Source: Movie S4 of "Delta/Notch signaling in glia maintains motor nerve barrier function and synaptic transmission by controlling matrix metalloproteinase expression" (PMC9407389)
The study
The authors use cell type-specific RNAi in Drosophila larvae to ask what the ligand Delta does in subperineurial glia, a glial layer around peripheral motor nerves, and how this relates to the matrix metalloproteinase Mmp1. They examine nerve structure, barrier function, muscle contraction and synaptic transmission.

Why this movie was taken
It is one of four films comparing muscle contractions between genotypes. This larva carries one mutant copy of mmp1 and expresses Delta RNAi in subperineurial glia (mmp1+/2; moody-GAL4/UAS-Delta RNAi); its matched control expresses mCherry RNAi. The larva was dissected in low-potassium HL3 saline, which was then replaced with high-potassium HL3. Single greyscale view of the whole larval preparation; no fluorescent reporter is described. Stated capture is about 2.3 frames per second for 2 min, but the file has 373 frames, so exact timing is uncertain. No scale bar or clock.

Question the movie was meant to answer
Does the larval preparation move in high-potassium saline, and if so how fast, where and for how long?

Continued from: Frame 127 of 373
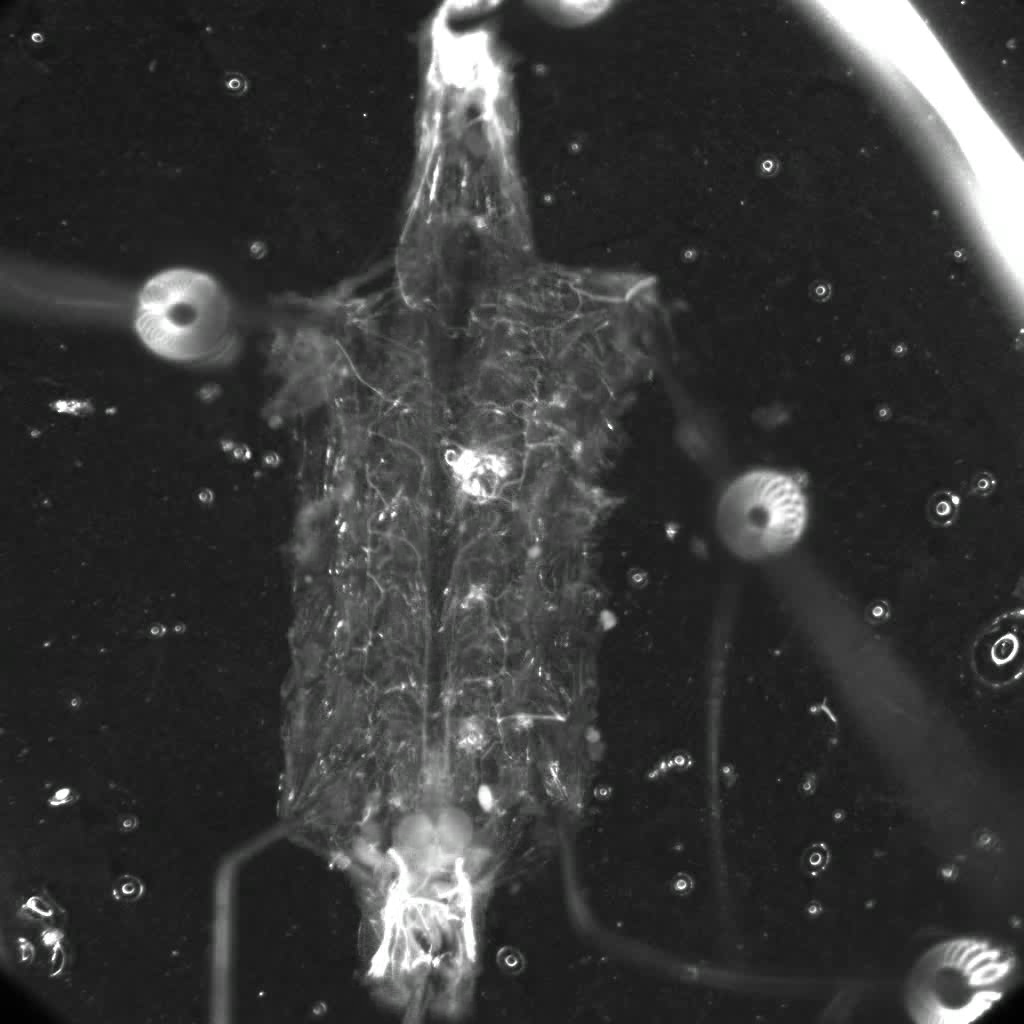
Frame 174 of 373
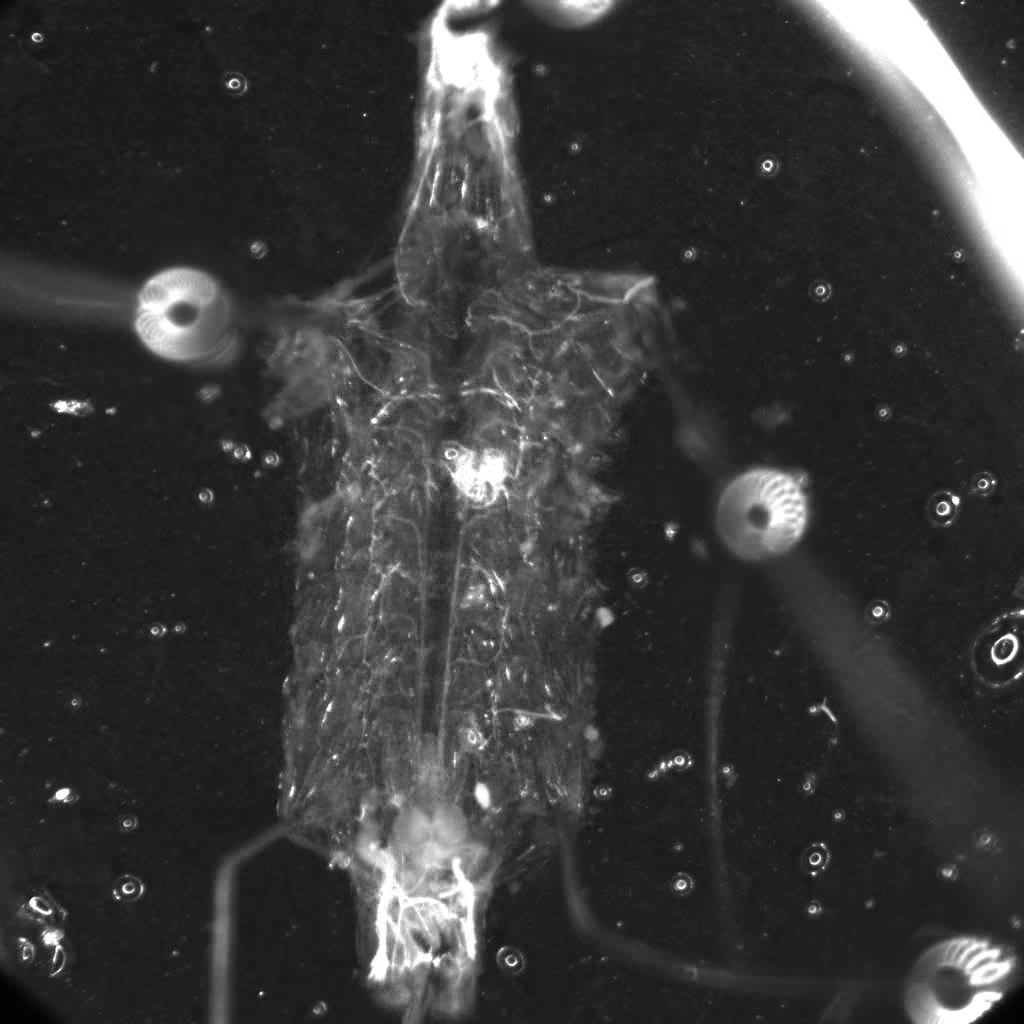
The body-wall muscles are still contracting and relaxing, now in quicker bouts that involve left and right sides together. Twice, much of the wall jerks toward the brain almost at once, near frames 128 and 148, and the paired midline nerves crowd together. Each time the wall then slides back toward the tail and the nerves spread into straighter tracks, the second time more widely and into the current frame. The first return starts in the half nearer the brain and reaches the tail about six frames (2 to 3 s) later, with fold highlights at mid-body on both sides. The second starts a little earlier near the tail than near the brain, and arched folds then cross both sides of a posterior segment. The pinned outline hardly changes.

The smaller changes I noted last time were therefore a lull, not lasting silence. Larvae can produce both forward and backward waves (PMC4637366), so the opposite orders of the two returns may reflect a nerve cord switching programmes. Repeated bouts fit motor axons firing in bursts, with sodium channels not fully inactivated, as expected if the glial seal slows potassium entry. The shared body wall can pull both sides together, however, and depolarised muscle may fire by itself. The matched control is needed to judge the mmp1 copy's effect.

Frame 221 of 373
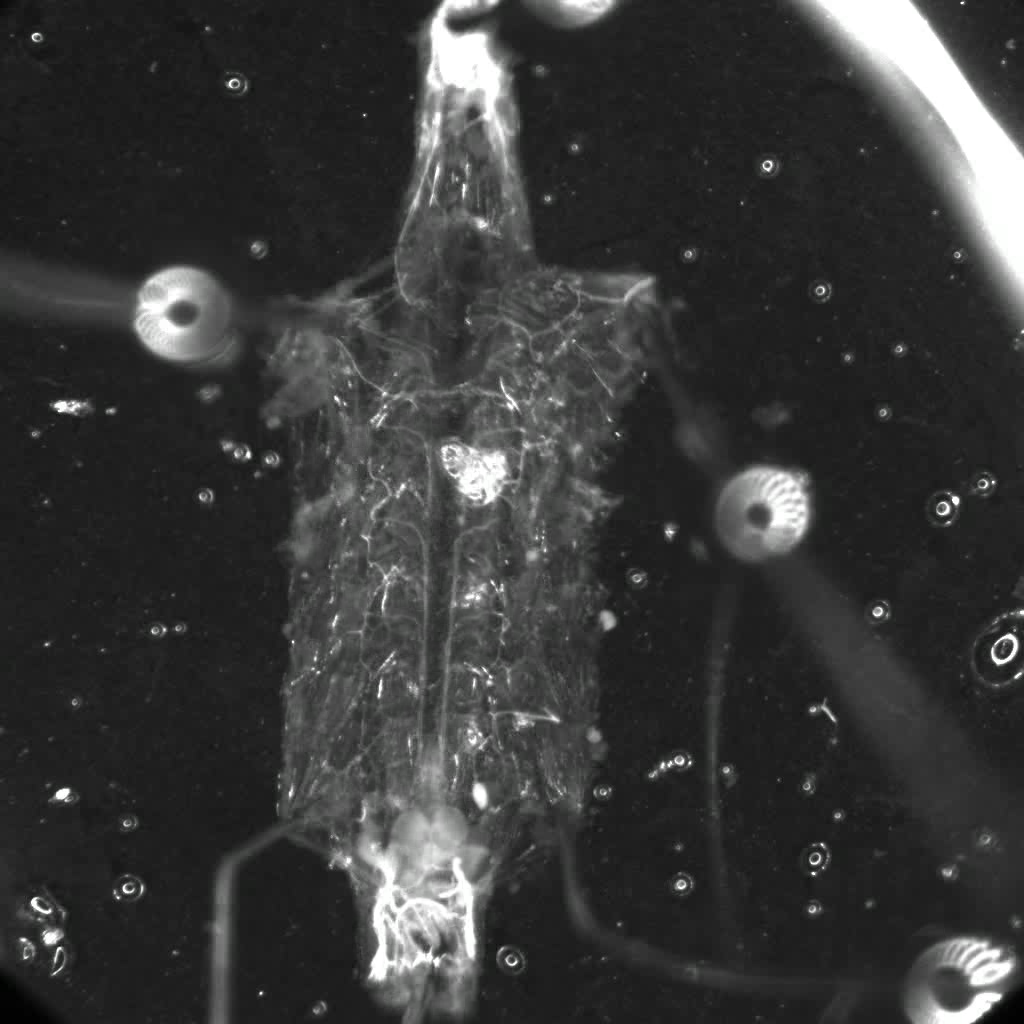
The body-wall muscles are still cycling between shortening and relaxation. The arched folds across the posterior segment flatten early in the interval, then return on both sides by its second half and persist into the current frame, now almost meeting across the midline. While they are down, the paired midline nerves turn slightly wavy, then straighten again. That probably means shortening elsewhere slackened them before tension shifted. Late on, sharp creases also form in the half nearer the brain, and the tissue clump on the midline rolls, probably dragged passively.

Refolding in the same segment shows that its muscles can still relax and contract again, which argues against a fixed potassium contracture. Recurrent bursts from motor axons remain the likelier driver, implying that at least some are still excitable. Activity has therefore recurred well beyond the exchange. The one clear shift toward the brain is small and reaches mid-body within two or three frames of the posterior segments, so a travelling wave cannot be separated from passive pull, and an intact glial seal is not proven.

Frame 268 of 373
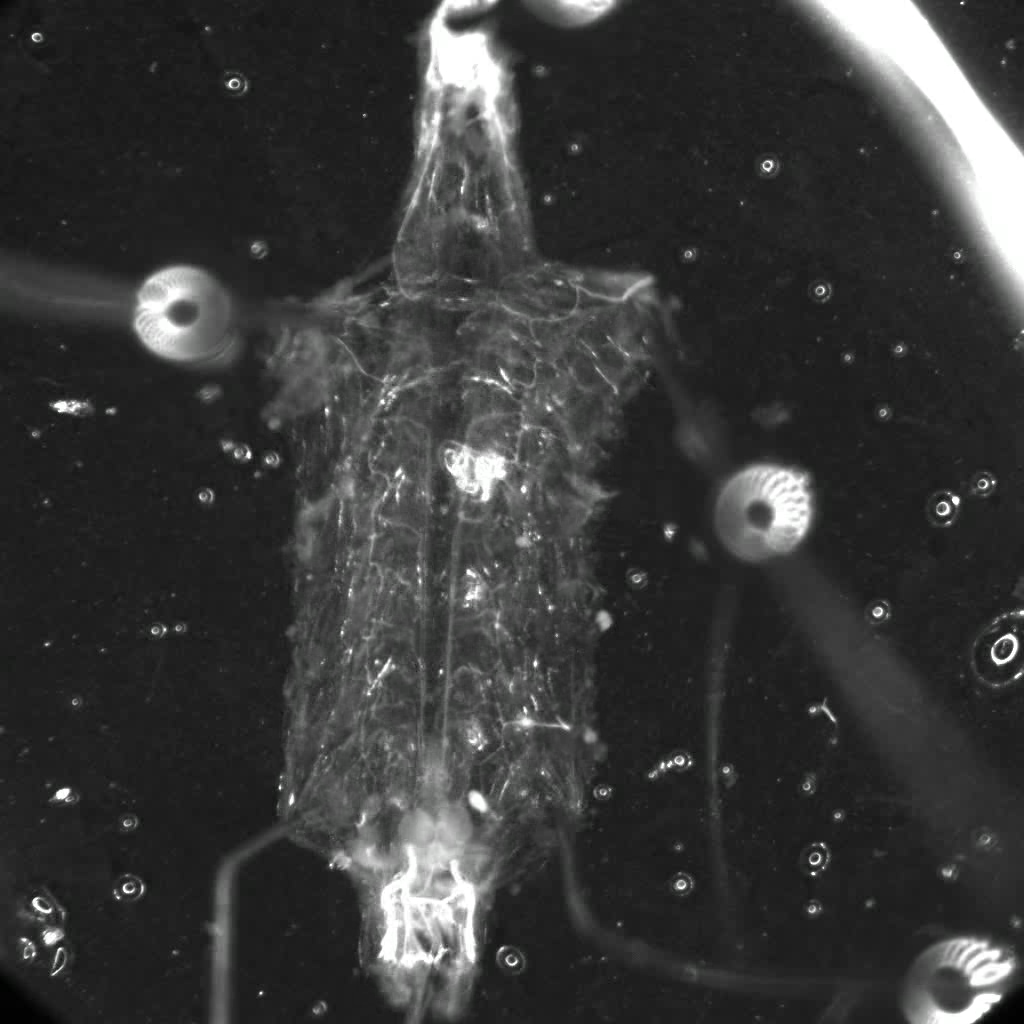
The body-wall muscles probably complete a cycle of activity that moves from tail toward brain. The arched posterior folds persist at first, then flatten as the midline nerves bend and crowd together at mid-body. Fold highlights next become prominent at mid-body and then in the half nearer the brain. The wall's shift toward the brain peaks near frame 245 in posterior segments and about 12 to 15 frames (5 to 7 s) later beside the brain, at up to about 4% of the preparation's length. By the current frame those creases have eased, the nerves run straighter again, and arched folds have re-formed near the tail. The head tracheae also rearrange late in the interval, so the head end probably moves too.

This order fits a slow forward-crawling wave, which in intact larvae runs from tail to head and is driven by the nerve cord. It is the clearest hint so far of coordinated motor output, and favours axons that still fire despite the presumed high potassium. Passive pull between pinned segments should shift them together more nearly at once, but may contribute. Still-excitable axons would fit slowed potassium entry, but the effect of the mmp1 copy cannot be judged without the matched control.

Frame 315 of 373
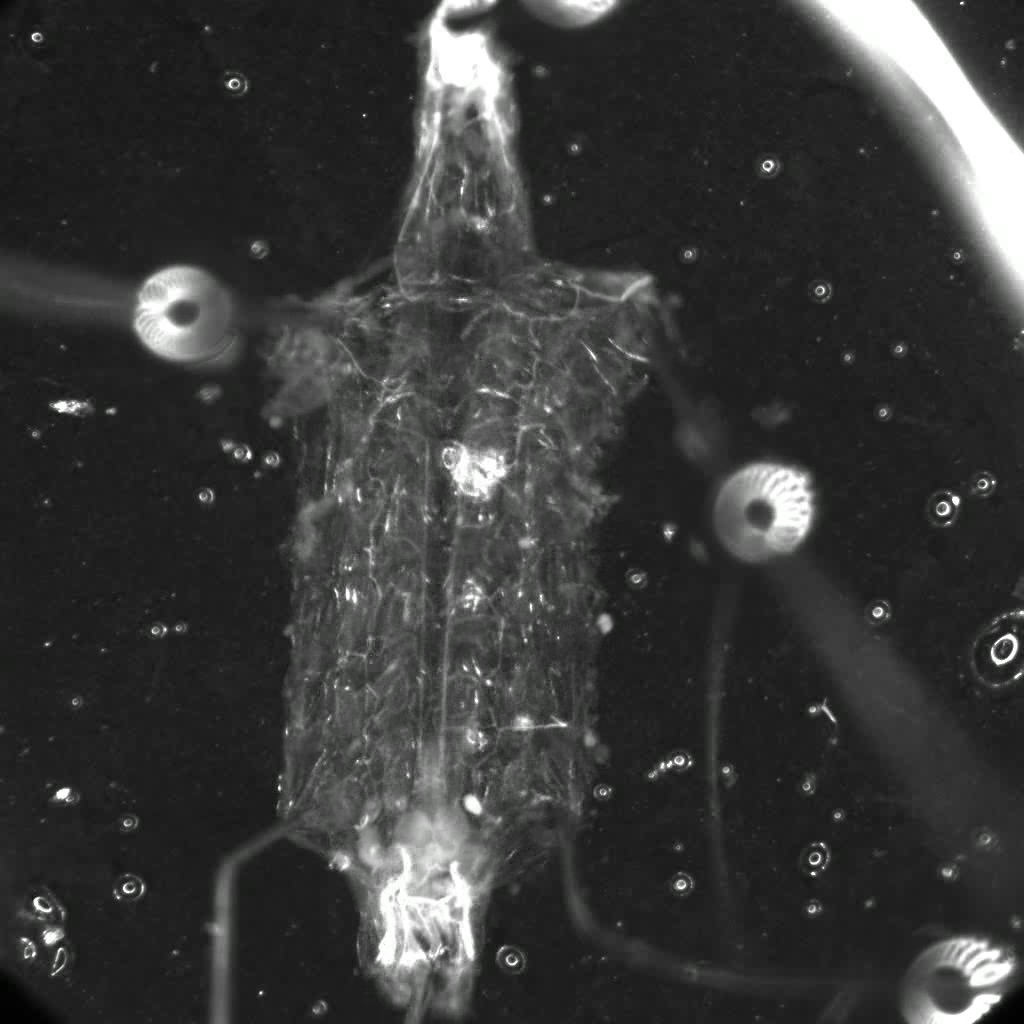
The body-wall muscles probably pass another wave of shortening from tail toward brain, repeating the last cycle's order. The arched folds near the tail persist at first, then flatten while the midline nerves bend and crowd together at mid-body, where arches appear on both sides. Folding then gathers in the half nearer the brain, tilting a tissue strand there, while mid-body highlights line up lengthwise, probably as fibres behind the wave are re-stretched. The peak shift runs from posterior segments to beside the brain in about 9 frames (4 s) and reaches about 5% of the preparation's length. By the current frame the strand has swung back, the nerves are straight, and weaker folds return near the tail.

Two cycles in the same order make chance pulling between pinned segments less likely and strengthen the case for patterned motor output. The mid-body surges are about 60 frames apart, or 26 s at the stated rate. Intact larvae repeat forward waves about every second, but the isolated nerve cord does so only about every 8 s (PMC4637366). Slowness alone is therefore no sign of potassium block. At least some motor axons probably still fire despite the presumed high potassium, consistent with a working glial seal, though only the matched control can show the effect of the mmp1 copy.

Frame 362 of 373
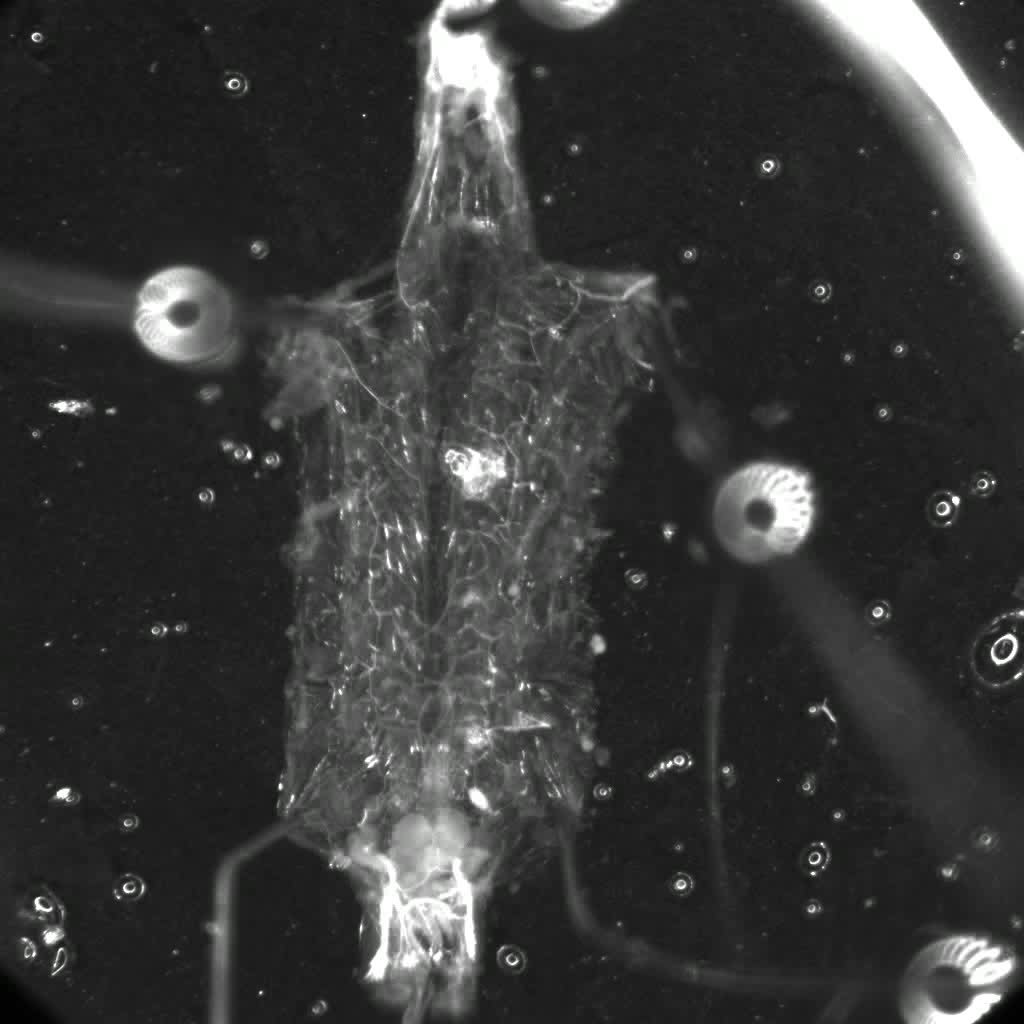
The body-wall muscles are probably passing a third tail-to-brain wave, again after a hold near the tail. The weak folds near the tail strengthen into arches on both sides and persist for more than half the interval, while the midline nerves ahead stay straight and taut. The arches then loosen, and by the current frame the activity has moved forward: segments nearer the brain pucker with short transverse creases, the nerves buckle into loops there, probably slackened by the shortening, and mid-body highlights line up lengthwise. The brain lobes come into sharper focus and the head tracheae arch, so the head end probably moves too.

The mid-body surge comes about 58 frames (25 s) after the previous one, so the rhythm has hardly changed. The tail hold lasts longer than in the second cycle but resembles that before the first, so it seems to be a normal part of the rhythm. A slow hold and faster advance suggest central circuits that delay release of each wave, although muscle coupled through the shared wall could contribute. The mid-body wall now shifts by at least 5% of the preparation's length, as much as in earlier waves. Persistent, unweakened waves favour excitable motor axons and slowed potassium entry, with no sign of paralysis so far.

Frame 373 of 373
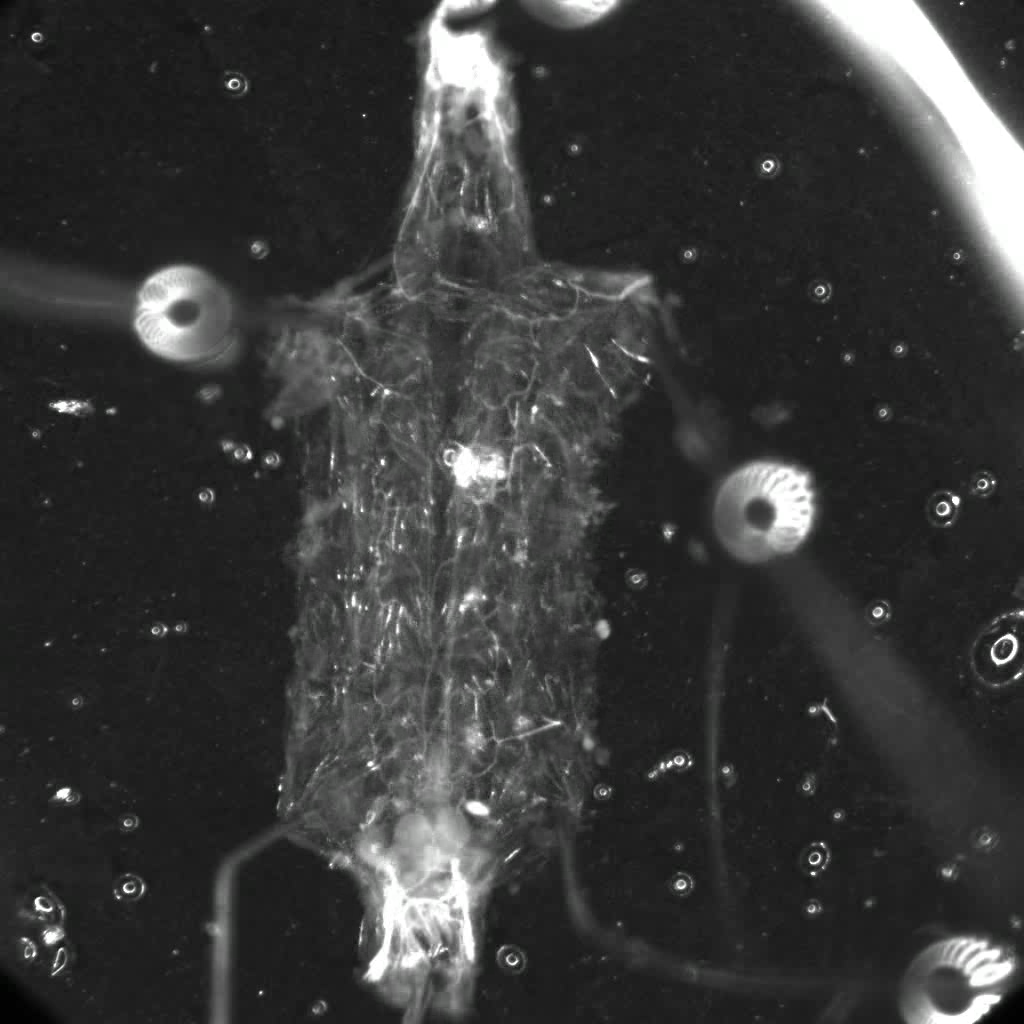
The body-wall muscles carry the third tail-to-brain wave to the segments beside the brain and begin to recover. The shift toward the brain peaks at mid-body around frames 362 to 365 and beside the brain near frame 369, where folds tighten and tilt the tissue strand. Behind it, lengthwise highlights at mid-body probably mark fibres being re-stretched as the wall slides back toward the tail. By the end the creases near the brain are easing, the midline nerves are straighter but still bowed, and the strand has only begun to swing back. Faint transverse wrinkles return near the tail, but the arched folds have not re-formed, so another cycle may be starting but cannot be confirmed.

Close sampling lets the shortening be followed from one segment to the next, so earlier doubts about a true travelling wave weaken. Such an ordered sequence, repeated three times, is hard to get from muscle depolarised by potassium alone; it probably reflects nerve-cord circuits driving motor axons that can still fire.

The larva is still moving when the film ends. That fits a glial seal that slows potassium entry despite Delta knockdown, perhaps because one mmp1 copy is lost. Proving that requires comparison with Delta knockdown carrying both mmp1 copies, as well as the mCherry control.

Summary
Drosophila larval motor circuits drive segmental muscles through axons that subperineurial glia shield from bath potassium. When septate junctions fail, potassium enters and blocks neuronal activity (PMC4231875). Times assume 2.3 frames per second; if the file spans exactly 2 min, they shorten by about a quarter.

From frames 1 to 29 (0–13 s) the pinned larva showed no clear contraction, even as its saline was drained. New fluid, presumably high-potassium HL3, flooded in at frame 30 (13 s). Blur hid fine movement until about frame 34, and the wall then only settled.

From about frame 58 (25 s) a fold formed near the tail, and a slow, weak shift passed toward the brain until about frame 110 (48 s). After a lull, quicker two-sided bouts followed (frames 127–200, 55–87 s), one of them returning in brain-to-tail order. From about frame 230 (100 s) three strong waves ran from tail toward brain. The third was subsiding at the end (162 s). Motor axons therefore probably stayed excitable, as a working seal would allow.

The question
Yes, the preparation moves after the presumed exchange. Movement was clear from about frame 58 to frame 373, with lulls: about 315 frames (137 s). It began near the tail and involved the whole body wall between the pins. The three late waves surged at mid-body near frames 238, 298 and 356, about 60 frames (25 s) apart. Each crossed the middle 40% or so of the preparation in roughly 9 to 18 frames (4–8 s). They shifted the wall by about 4–6% of the preparation's length, without weakening. Absolute speed cannot be given without a scale bar, and timing is uncertain. The bath composition is not visible.

The companion films, one larva each and matched by file number, put this in context. With Delta RNAi and both mmp1 copies, a small shift fades by about frame 65 and almost no movement follows. The mCherry RNAi larvae, with or without the mmp1 mutation, keep moving like this one. This agrees with loss of one mmp1 copy restoring movement after Delta knockdown, but single films cannot prove it and none shows the barrier itself.

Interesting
1. A weak slow shift, then irregular bouts, came before regular strong waves. Central circuits may settle into a crawling rhythm after the exchange. The mmp1-mutant mCherry control also becomes vigorous only after about frame 130, so the delay may not depend on Delta. Confidence: high for the late waves, moderate for the sequence, low for the cause. Test: film more larvae per genotype and image motor neuron calcium.

2. Waves appear only after the fluid exchange. Moderately raised potassium might excite central circuits, or the exchange may have stimulated sensory neurons; the short baseline could also be chance. Confidence: low. Test: swap low-potassium for low-potassium saline, vary potassium in steps, and cut the nerves to separate central drive from direct muscle depolarisation.

3. The waves repeat about every 25 s, compared with about 1 s in intact larvae and 8 s in the isolated nerve cord (PMC4637366). Folds hold near the tail for roughly 15 to 30 frames before each advance, so much of the cycle is waiting. Nerve-cord circuits may delay each release, or slow muscle relaxation, pinning or altered ions may prolong it. Confidence: high for the slow rhythm, low for its cause. Test: record motor nerves and muscle together, and vary pin tension and potassium.

